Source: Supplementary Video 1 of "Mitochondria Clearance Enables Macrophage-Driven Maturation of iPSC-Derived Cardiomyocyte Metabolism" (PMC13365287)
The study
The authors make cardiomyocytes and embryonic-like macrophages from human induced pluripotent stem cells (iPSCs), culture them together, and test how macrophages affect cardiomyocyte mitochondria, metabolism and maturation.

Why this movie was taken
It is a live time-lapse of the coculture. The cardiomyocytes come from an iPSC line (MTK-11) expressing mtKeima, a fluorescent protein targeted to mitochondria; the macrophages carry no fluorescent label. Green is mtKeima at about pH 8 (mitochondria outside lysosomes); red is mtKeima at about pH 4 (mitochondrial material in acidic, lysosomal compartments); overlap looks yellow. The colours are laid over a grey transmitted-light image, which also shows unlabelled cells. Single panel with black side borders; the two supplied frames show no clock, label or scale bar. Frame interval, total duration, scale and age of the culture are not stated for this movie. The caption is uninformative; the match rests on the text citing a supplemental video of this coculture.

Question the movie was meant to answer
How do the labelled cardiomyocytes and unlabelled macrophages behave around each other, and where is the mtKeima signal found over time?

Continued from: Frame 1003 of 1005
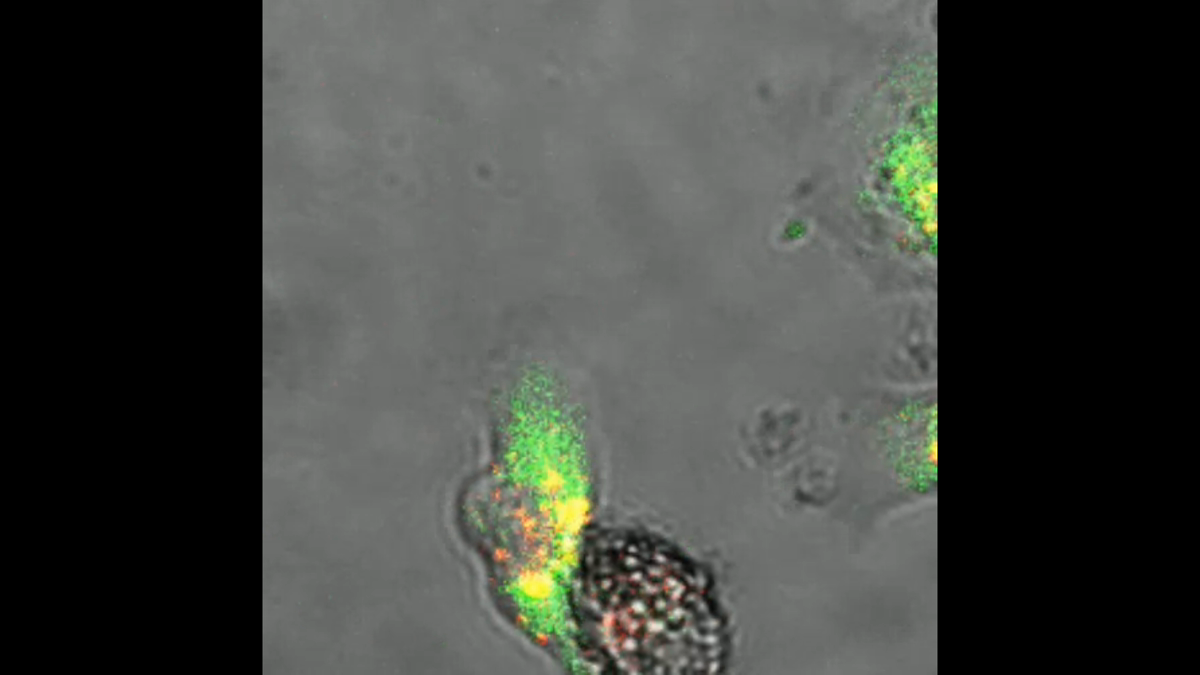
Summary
The cardiomyocyte fills its cytoplasm with neutral mitochondria and keeps partly acidic mtKeima beside its probable nucleus, consistent with its own mitophagy. An unlabelled, vesicle-packed cell, probably a macrophage from its rapid shape changes, repeatedly presses into it, rounds up and returns. The cardiomyocyte answers by cupping its partner with mitochondria-bearing arms and retracting them.

Times are frame numbers, as the interval is unknown; each new image is held for about five frames, and for longer at the two circled episodes (137–255), so the movie holds about 184 distinct images. Acidic mtKeima first appears within the macrophage's outline by 43. Between 207 and 231, a mainly neutral spot among its vesicles is replaced by a mostly acidic one, which then travels with the cell through 472. Between about 557 and 581, acidic signal inside the macrophage more than doubles and scatters into many spots, and it persists to 1003, including when clefts open between the cells (748, 811). Both cells migrate far together late (811–937). The simplest reading is that the macrophage takes in cardiomyocyte mitochondrial material and stores it in lysosomes, while the cardiomyocyte also recycles its own.

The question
Partly answered. The cells' behaviour is clear: they stay partners throughout, with the macrophage probing and the cardiomyocyte wrapping, yielding and recovering (343–418, 643–748, 1003). Signal location is also fairly clear: neutral mtKeima stays mainly in labelled cells, mixed signal lies near the cardiomyocyte's probable nucleus, and mostly acidic spots persist among macrophage vesicles (256, 418, 613, 748, 1003). Because only cardiomyocytes make mtKeima, this supports transfer and lysosomal storage. Entry is not resolved. The switch at 207–231 is the best candidate for acidification and the rise at 557–581 for added cargo, but the first is a single step between images, the cells overlap, and no fragment visibly crosses. A large acidic cluster inside the shared border at 527–531 mostly returns to the cardiomyocyte's mass by 541, so signal within the macrophage's outline is not always cargo. The movie cannot show whether macrophages change metabolism or maturation, having one main pair and no control.

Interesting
1. The macrophage's acidic material goes from one main compact spot (256–511) to many scattered specks (577–1003), with more than double the total signal. Lysosomal fission alone would not raise the total, so repeated uptake, later acidification of faint cargo, or a change in focal depth must contribute. Confidence is high in the change, low in the cause. Test with confocal volumes, a lysosome dye and photoconvertible mitochondria to date each cargo.

2. The pair migrates together, and the cardiomyocyte repeatedly rebuilds its cup. Once, a macrophage process crosses the neck of the cardiomyocyte's arm and the arm has retracted in the next image (797–801). Adhesion or attraction could hold the cells; the macrophage might also pull or pinch. Confidence is high in the association, low in the mechanism. Test by blocking candidate adhesion molecules and measuring traction, with a cardiomyocyte marker to confirm that this motile cell is a cardiomyocyte.

3. Two pieces of neutral mtKeima lie outside the cell bodies without acidifying. A speck (751–1003) drifts toward the neighbouring cell from about 885, so it probably sits on a thread of that cell; a rounder patch (797–961) follows the macrophage. Either could be a migration remnant, a hidden extension or shed mitochondria. Confidence is low that either is detached. Test with membrane and membrane-potential dyes, electron microscopy and added macrophages.

